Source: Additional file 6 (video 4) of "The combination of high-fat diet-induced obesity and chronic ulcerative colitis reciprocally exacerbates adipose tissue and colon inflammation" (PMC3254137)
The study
The authors feed male C57BL/6 mice standard chow or a high-fat diet for 8 weeks, with or without two 5-day cycles of 3% dextran sodium sulfate (DSS) in the drinking water (weeks 1 and 4) to induce chronic colitis, and examine the colon, adipose tissue and immune cells.

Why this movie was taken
It is the colitis + high-fat diet example in a set with one video for each of the four groups (control, colitis, high-fat diet, both). It shows the microvasculature of epididymal (visceral) fat in an anaesthetised mouse. Rhodamine 6G, injected intravenously, makes leukocytes and their contacts with the vessel wall visible by epi-fluorescence. Single greyscale panel, x20 objective. In the paper, rolling leukocytes are those moving slower than cells in the regular flow; adherent ones stay still for at least 30 s. No clock or scale bar is visible in the frames supplied; frame interval not stated.

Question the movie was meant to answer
How do leukocytes behave in the vessels of this fat tissue, and do any roll along or stick to the wall?

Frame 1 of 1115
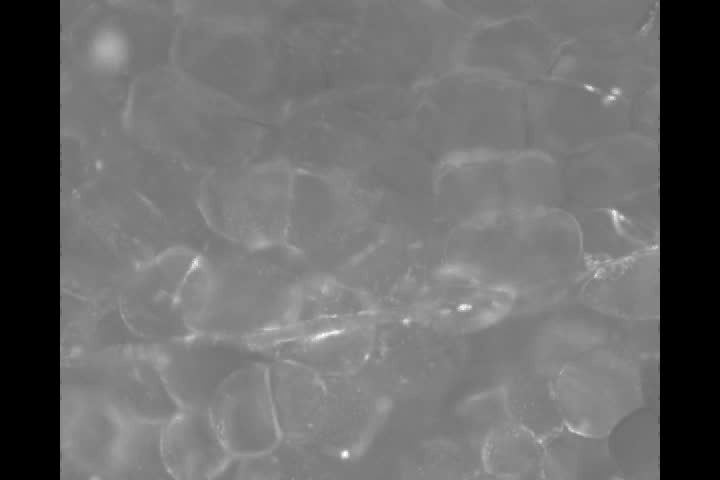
Epididymal fat is a packing of large adipocytes, each filled by one lipid droplet that squeezes cytoplasm into a thin shell, with fine vessels threaded between them. Here the lipid-filled interiors stay dark while the rims glow faintly, probably because rhodamine 6G, a cationic dye that energised mitochondria take up, also stains the adipocyte shells and the endothelium beside them. Circulating leukocytes load the dye strongly, as do platelets, whereas red cells lack mitochondria and remain dark.

In other tissues, leukocytes leave the flow mainly in postcapillary venules: selectins slow them into rolling, then chemokine-activated integrins arrest them on the endothelium. Obese visceral fat is known to raise these adhesion molecules, and gut inflammation could add cytokines or bacterial products; the movie asks how leukocytes behave when both stresses coincide.

At this moment, what is probably a microvessel or a vessel-bearing stromal strand runs between the adipocytes across the lower middle of the tissue, carrying elongated bright bodies and compact spots along it. A few other compact bright bodies sit between adipocytes elsewhere. These are candidate leukocytes, but some may be platelets, stained endothelium or resident stromal cells. A single frame cannot separate flowing, rolling and adherent cells; that needs displacement over time.

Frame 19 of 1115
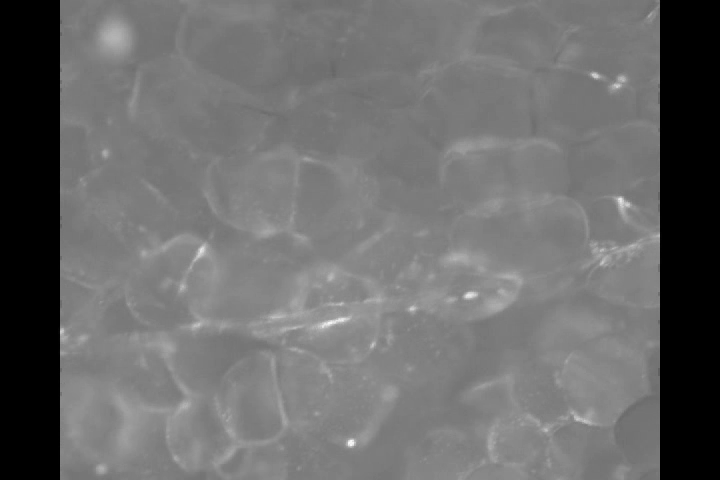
The candidate leukocytes are holding their places in the tissue. The whole fat pad shifts sideways and upward late in this interval, most of it in one quick step after a much smaller drift, as a breath or gut movement in the anaesthetised mouse would produce. Adipocytes, strand and bright bodies all move together, so this is not leukocyte migration.

Against neighbouring adipocytes, the compact body near the strand's right end, the isolated spot below the strand and the cluster at the upper right stay put. Rolling cells should advance along a wall, so these are either adherent leukocytes or resident stained cells; without a known frame interval, the 30 s criterion cannot be applied. The elongated bodies in the strand are equally fixed, making endothelium, pericytes or other stromal cells more likely than flowing blood cells there. No cell can be followed travelling through a vessel, though fast flow could escape this sampling.

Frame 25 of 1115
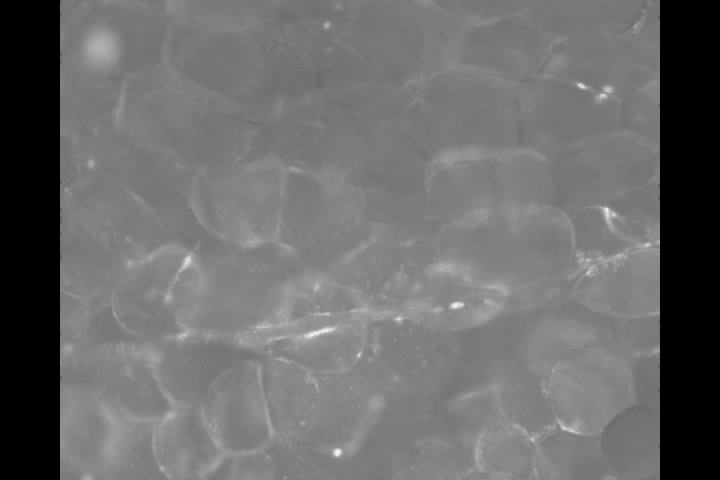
A small, strongly stained body appears among the adipocytes well above the strand, the clearest sign so far of a blood cell in transit. No comparable spot was evident at the last note. It seems to hold its place to the end of the interval, but the video only repeats one captured image there, so its stay is unmeasured. An earlier image with the pad in nearly the same position and equally sharp lacks it, so defocus explains it poorly. A leukocyte or platelet clump carried through a fine vessel between adipocytes is more plausible, though its entry is not seen.

The pad slides sideways and down in a single step. This opposes the earlier upward jump, which fits breathing or gut movement. The strand's elongated bodies, the isolated spot below it and the upper-right cluster still keep their places among the adipocytes, which strengthens the reading of arrested or resident cells. No cell can be followed rolling along a vessel wall.

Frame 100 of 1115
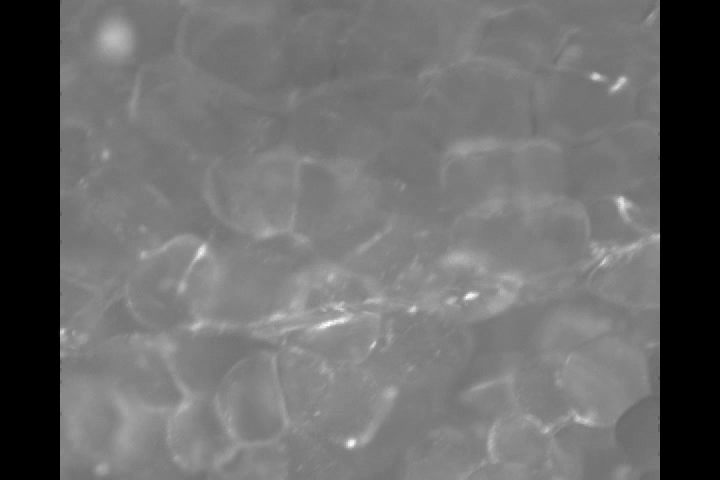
The strand shows its first likely passing blood cell. Mid-interval an elongated bright body lies along the strand just below its right-hand body, for one captured image only. The images just before and after, with the pad almost in the same position and at similar focus, lack it. A leukocyte or platelet clump moving quickly through a perfused vessel, drawn out by its own motion, is the likeliest reading; with no track it cannot be called rolling.

The compact body at the strand's right end, the isolated spot below the strand and the large elongated body keep their places relative to the adipocytes. The longer stay strengthens the case against rolling, but does not separate adherent leukocytes from stained wall or stromal cells. The small body that appeared above the strand is gone by the next captured image, so brief passage is likelier than adhesion.

At the end, extra bright patches lie in the strand just above the large elongated body. They could be blood cells, but the pad jumps sideways and upward in the same step, as with a breath, so a changed depth could also reveal fixed cells.

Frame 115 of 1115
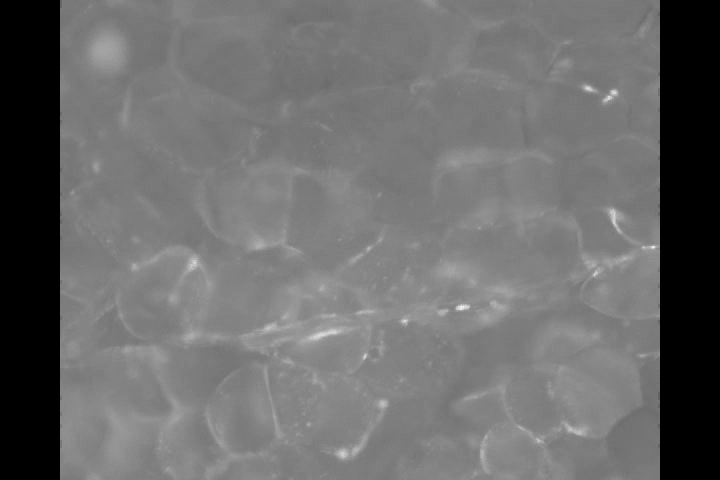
The fat tissue changes position and then depth, while its bright cells show no rolling or new arrest. The pad moves sideways and downward mostly early on, then nearly settles. Late on, adipocyte borders that were thick and hazy become fine lines and many small puncta emerge, so a slightly different tissue layer is in focus, probably after a breath or gut movement. The dimmer rod-like bodies therefore need not mean lost dye or departing cells.

The strand's brightest right-hand body keeps its spacing from its dimmer neighbour, so neither is rolling. In sharper focus it looks elongated along the strand, which fits a flattened wall or stromal cell but does not exclude a deformed, arrested leukocyte. The spot below the strand now appears joined to a thin curved process along an adipocyte border, so calling it isolated was too simple: it may belong to a capillary or perivascular cell.

The extra patches above the large elongated body fade early, before the clearest focal change, which weakens lasting adhesion there.

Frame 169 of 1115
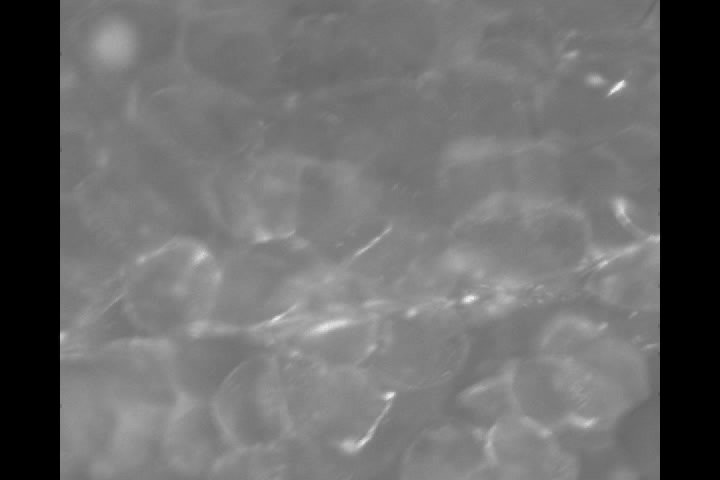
A blood cell probably passes along the strand while the fat pad rocks back and forth and the fixed cells stay where they are. Early on, a bright patch lies beside the strand's right-hand body in one captured image and is gone in the next, with the pad barely moved; focus softens slightly, so a depth change is not fully excluded.

The sideways reversals fit breathing, and the largest focal change comes at the end: the adipocytes below the strand lose their crisp borders and fine puncta, while two thin structures next to them sharpen. The strand's right-hand body, its left neighbour and the spot below the strand all shift together with the adipocytes, so none is rolling. The right-hand body now looks rounder, so the elongated outline noted earlier depends on focus and is weak evidence for a flattened wall cell. The upper-right cluster resolves into one sharp rod and one blurred body at unchanged spacing.

The spot below the strand now ends a straight, continuous process, supporting a capillary or perivascular cell over a free leukocyte. The thin oblique segment above the strand goes from beaded to smooth, perhaps a capillary wall coming into focus.

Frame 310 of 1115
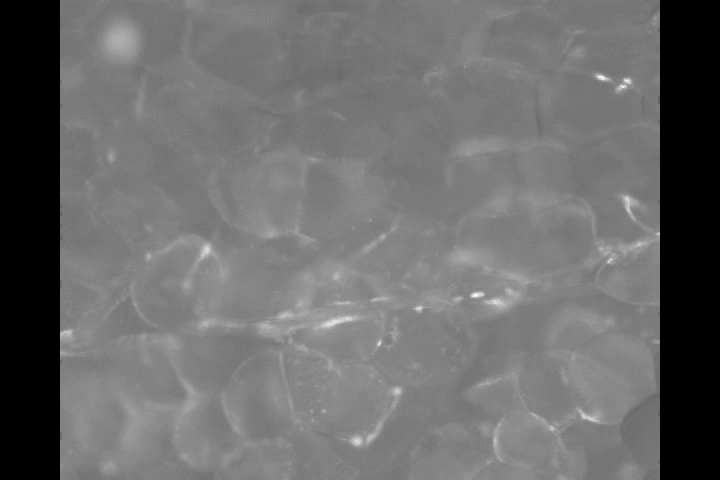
The strand probably receives another blood cell at the very end: a bright elongated body lies against the lower side of its right-hand body, where none was evident in the preceding image. The pad has just swung sideways and upward, but an earlier image with the pad in nearly that position lacks the body, so depth alone explains it poorly. It is seen in one captured image, so it shows neither rolling nor arrest.

The fat pad first passes through two focal depths. Focus then stays fairly steady, with crisp borders and puncta in the adipocytes below the strand, although the pad keeps making sideways swings, as breathing or gut movement would produce.

The strand's right-hand body, its left neighbour and the spot below the strand keep their spacing from the adipocytes. The oblique segment above the strand is beaded in the crisp layer and smooth outside it, so the earlier smoothing was probably focal. Likewise, the upper-right rod splits into adjoining spots whenever this layer sharpens: possibly clustered leukocytes or platelets, or one unevenly stained cell. The puncta below the strand persist while focus is steady, which argues against flowing platelets; they are perhaps clustered mitochondria in the adipocyte shell.

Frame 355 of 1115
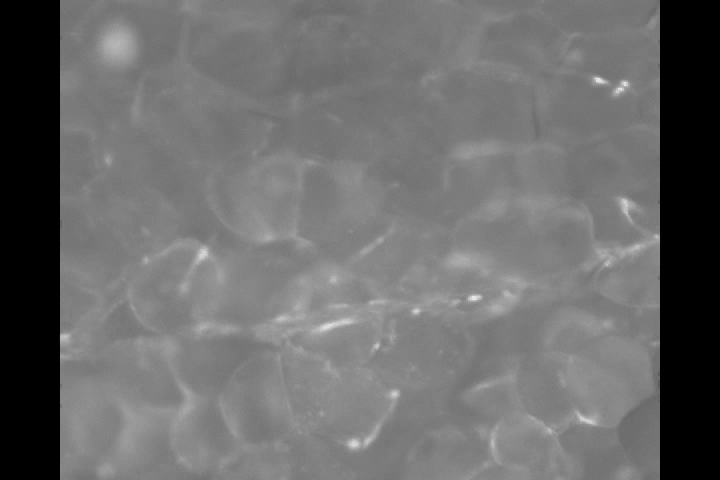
The strand has carried a blood cell past its right-hand body, in all likelihood. The elongated bright body that lay against that body at the last note is gone in the next captured image, while the adipocyte borders and puncta are still crisp, so defocus explains its loss poorly. At ordinary video rates distinct images come about four per second, so it left within a fraction of a second. A leukocyte or platelet clump moving with the flow fits that speed; a rolling cell should have reappeared a short way along the wall, and none did.

Later a small compact spot shows in the strand above the large elongated body, again for one image while the tissue is in focus, and may be a second passing cell.

The right-hand body, its left neighbour, the spot below the strand and the upper-right cluster keep their spacing from the adipocytes, so they remain arrested or resident cells. The pad itself rocks sideways and through focus, softening at the end, which fits breathing.

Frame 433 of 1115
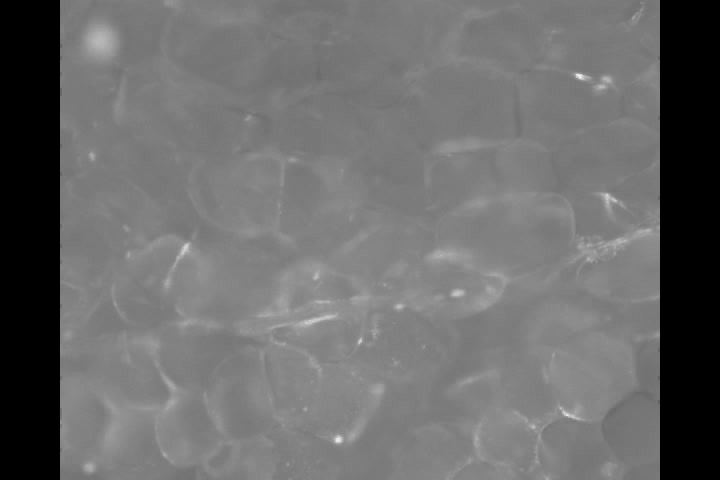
Blood cells probably cross the tissue in more than one vessel. Early on, a bright streak lies lengthwise on an adipocyte border well above the strand for a single captured image; at the end a compact spot shows on the same border. A fine capillary between those adipocytes, passing leukocytes or platelets one at a time, would explain both, though no path between them is seen. In the strand, a further body lies beside the right-hand body in one image only.

The fat pad drifts sideways and upward overall and rocks several times, as breathing or gut movement would produce. The strand's right-hand body, its left neighbour and the upper-right cluster move with the adipocytes, so none is rolling. The right-hand body dims toward the end as a different layer comes into focus, so dimming need not mean a departing cell.

The newly sharpened layer separates structures that had merged. The lower spot below the strand is now a compact round body while its adjoining process blurs, so they lie partly at different depths, and an arrested leukocyte beside or inside a capillary is again plausible. At its far right end, the strand shows a meshwork of short strands whenever focus sharpens, perhaps a mitochondria-rich stromal cell or fibrous tissue.

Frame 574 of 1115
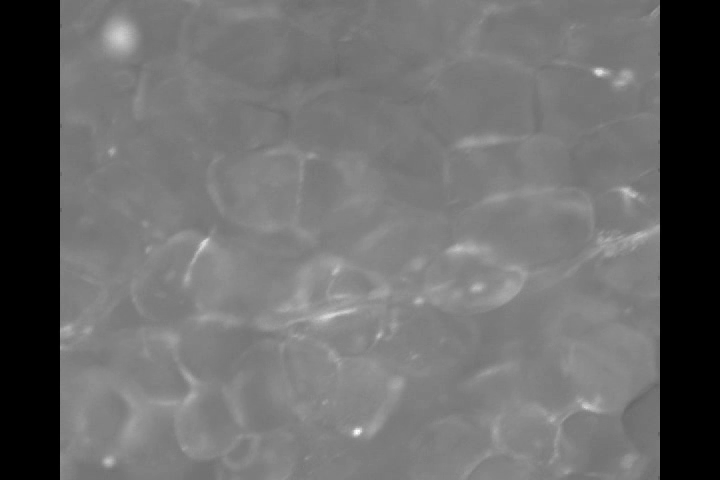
The strand still carries passing cells while none rolls. Mid-interval a bright streak lies along the strand against its left neighbour in one captured image; images with the pad in nearly the same position lack it. A blood cell smeared by its own fast motion is the likeliest explanation.

Two compact specks among the upper adipocytes behave the same way. One, on an adipocyte border well above the strand, is gone in the next image although the pad has barely moved and focus has not softened. The other, near the top, is as bright as the strand's cells and shows in a single image. Passing leukocytes or platelets in a fine capillary fit both better than focus does, though neither leaves a track.

The pad makes several sideways and upward swings, as breathing or gut movement would produce. The strand's right-hand body, its left neighbour, the round body below and the upper-right pair travel with the adipocytes. The right-hand body stays about half as bright as early in the movie, and broader, because the layer in focus has changed lastingly. The round body stays compact, fitting an arrested leukocyte or rounded resident cell. At ordinary video rates its stay would be only about 20 s, so 30 s adhesion remains unproven.

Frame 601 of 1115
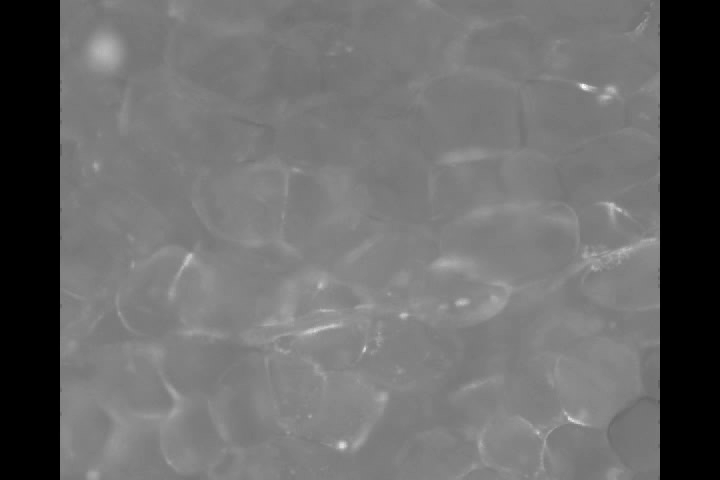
The fat pad goes through what looks like one breathing cycle, and its stained cells show no rolling or new arrest. The pad shifts sideways and down, returns almost exactly to its starting place, then makes the same excursion again. Depth seems to follow: puncta in the adipocyte shells and the meshwork at the strand's far right end sharpen with each excursion and soften on each return. The two extremes lie about 20 frames apart, some two thirds of a second at ordinary video rates, which fits breathing better than gut movement, although two excursions are few. A stretch this short cannot test 30 s adhesion.

The strand's right-hand body, its left neighbour, the round body below and the upper-right pair keep their spacing throughout, so they remain arrested or resident cells. Faint specks near the top reappear at each crisp phase and are probably fixed structures. They lie apart from the brief speck I considered a passing leukocyte or platelet, so they do not weaken that reading.

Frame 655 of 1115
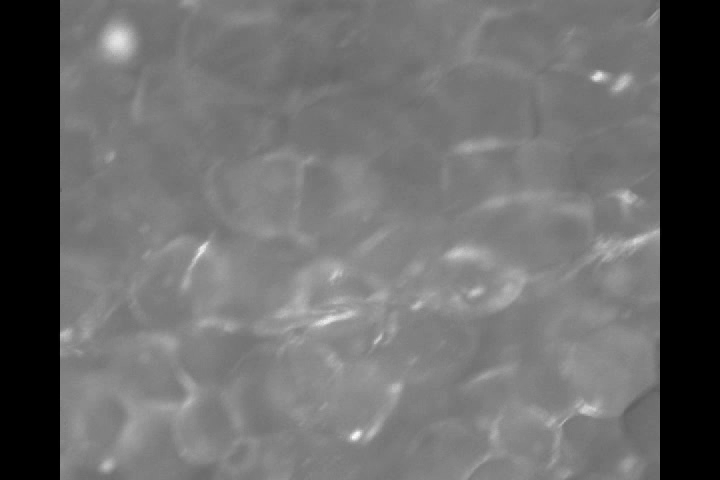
The fat pad is still being carried by the animal's movements, and its stained cells show no rolling or new arrest. The pad drifts slightly, then swings sideways and upward mid-interval, returns, and swings that way again in the last step, when the adipocyte puncta and strand meshwork blur. The two swings lie about 24 frames apart, but the gap before them is longer, so the rhythm is less regular than in the preceding excursions; gut movement may be mixed with breathing.

The strand's right-hand body, the round body below and the upper-right pair keep nearly the same spacing from the adipocytes. Their oblique stretching at the end follows the pad's motion, so it is probably blur rather than cells deforming. The left-margin patches return with the shift, confirming they belong to the tissue. A few small patches also show in the strand just left of the right-hand body at the end; blood cells or blurred wall structures could look like this.

While focus holds, the upper-right rod continues into a thin line along an adipocyte border. It may be a capillary or perivascular cell, though a leukocyte arrested in a capillary remains possible.

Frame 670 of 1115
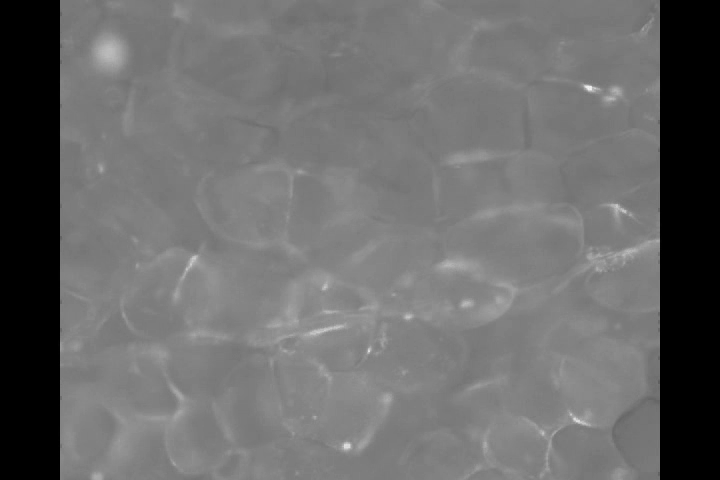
The fat pad moves back into the sharp layer, and its stained cells show no rolling or new arrest. The oblique smear of the fixed bodies first clears with almost no sideways shift, because the pad has stopped moving or changed depth; the pad then slides sideways and down while borders sharpen further. The patches just left of the strand's right-hand body change in the first of these steps, with the pad in place, so passing blood cells are possible there, but the smear clears in the same step.

The strand's right-hand body, its left neighbour, the round body below and the upper-right pair all shift nearly equally with the adipocytes, so they remain arrested or resident cells.

Focus also reveals cell form. The compact body just above the strand's meshwork becomes branched, its arms spreading between adipocytes, which suggests a capillary junction, stromal cell or tissue macrophage more than a rounded leukocyte. The right member of the upper-right pair separates into two adjoining spots, while its partner continues as a thin line along an adipocyte border. Leukocytes or platelets lodged beside a capillary could look like this, as could one unevenly stained perivascular cell.

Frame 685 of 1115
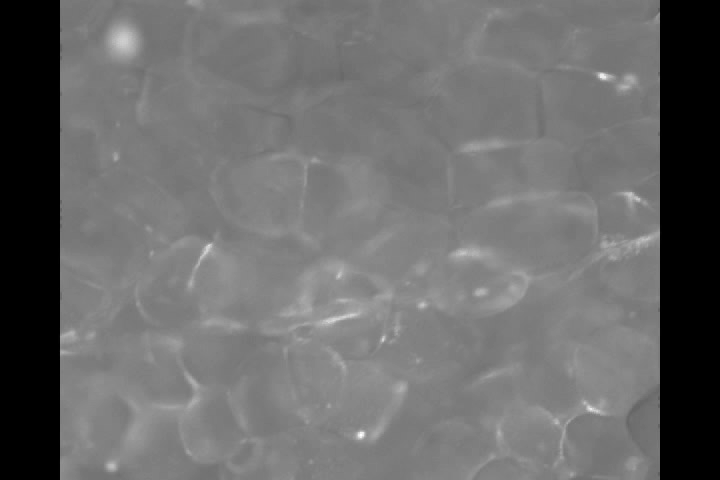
The fat pad rests in the sharp layer for most of this interval, then begins another excursion, while its stained cells show no rolling or new arrest. It barely moves at first, drifts a little sideways and upward, then makes most of that shift in the last step. The strand's meshwork and the adipocyte puncta below it soften mainly in that step, so sideways-upward movement again accompanies loss of this layer. This fits breathing, perhaps with gut movement added.

The strand's right-hand body, its left neighbour, the round body below and the upper-right pair travel almost equally with the adipocytes, so they remain arrested or resident cells. The body above the meshwork keeps its arms despite the softening, which modestly supports a stromal cell, macrophage or capillary junction over a rounded leukocyte. The diffuse round glow at the upper left also travels with the pad, so it probably comes from a stained cell at another depth, of unknown type.

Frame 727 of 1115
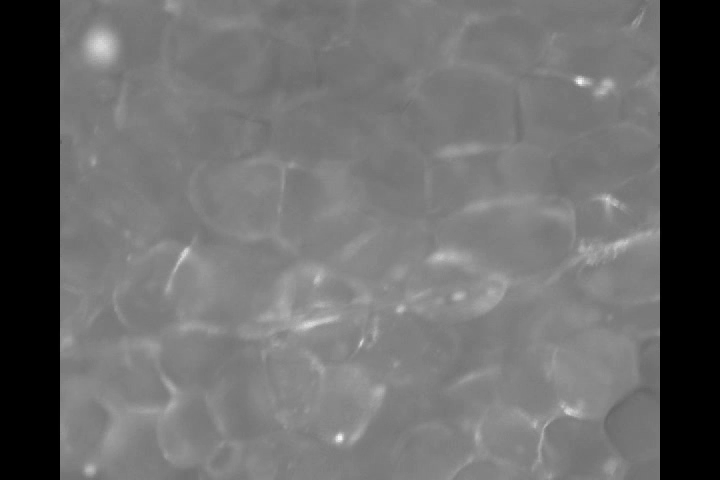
The strand again carries blood cells past its fixed, stained ones. Mid-interval, a second compact body, brighter than the strand's right-hand body, appears just to its left for one captured image; in the image before, a smaller spot lies farther left in the strand. The fat pad then lies almost where it began, at similar focus, yet no such body was evident at the start and it is gone in the next image, about a quarter of a second later at ordinary video rates. Focus therefore explains it poorly, and a leukocyte or platelet clump moving quickly through a perfused vessel is the likeliest reading. With no track or measured speed, this cannot be called rolling. A faint spot and streak near the same place at the end could be further passing cells or blur.

The right-hand body, its left neighbour, the round body below and the upper-right pair keep their spacing from the adipocytes as the pad swings sideways and down, returns, then drifts that way again, as breathing might produce. They remain arrested or resident cells.

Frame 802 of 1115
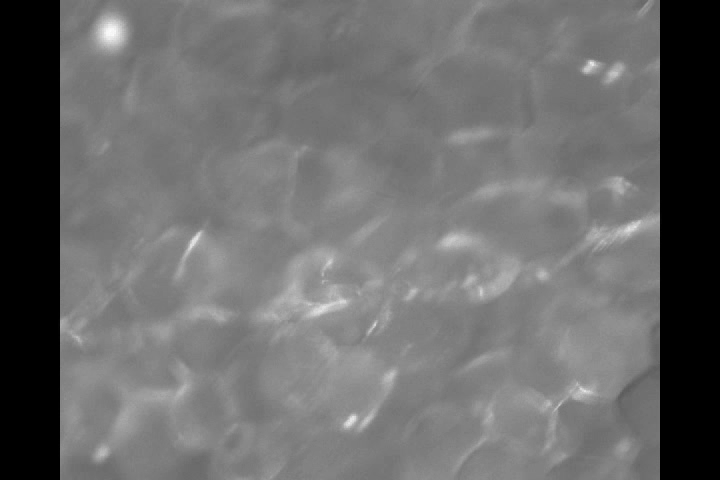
The strand probably carries another blood cell. A compact round body appears in the final view, between the strand's right-hand body and its meshwork, where no comparable body was evident just before. It lies along the strand's course and stays rounded while the fixed bodies are stretched by the pad's motion, so it was probably moving differently from them. A leukocyte or platelet clump in the vessel is likelier than a fixed cell, though a change of depth comes with it and neither rolling nor arrest can be claimed.

The fat pad mostly wobbles, with one brief upward swing early on, then moves sideways and upward in the last step as adipocyte borders and puncta soften, as with earlier breath or gut movements. Around the right-hand body a group of patches replaces a single compact spot; further blood cells beside it, or the focal change, could explain them. Its left neighbour, the round body below and the upper-right pair travel with the adipocytes, so they remain arrested or resident cells; their shared oblique stretching is probably blur.

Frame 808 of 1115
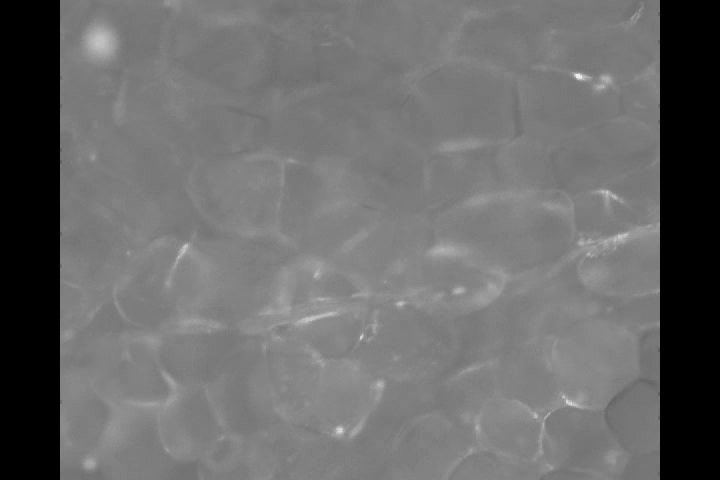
The compact body between the strand's right-hand body and its meshwork is gone in the one new image of this interval, which fits a blood cell carried on by the flow. It only seemed to stay put because the video repeats a single image until then, so it was not arrested for any measurable time. The depth changes in the same step, so a fixed cell leaving focus is not excluded, but earlier views with the pad displaced about as far show nothing at that spot.

The fat pad has swung sideways and down, bringing back the layer with crisp adipocyte borders and puncta, as on the return stroke of a breath. The patches around the right-hand body give way to one compact spot again, and the body below the strand rounds up, so its stretched outline was blur rather than cell deformation. Both, with the left neighbour and upper-right pair, travel with the adipocytes, so no rolling is seen.

The strand resolves into fine parallel lines, probably the walls of a microvessel or elongated stromal cells, or possibly streaks drawn by cells in flow.

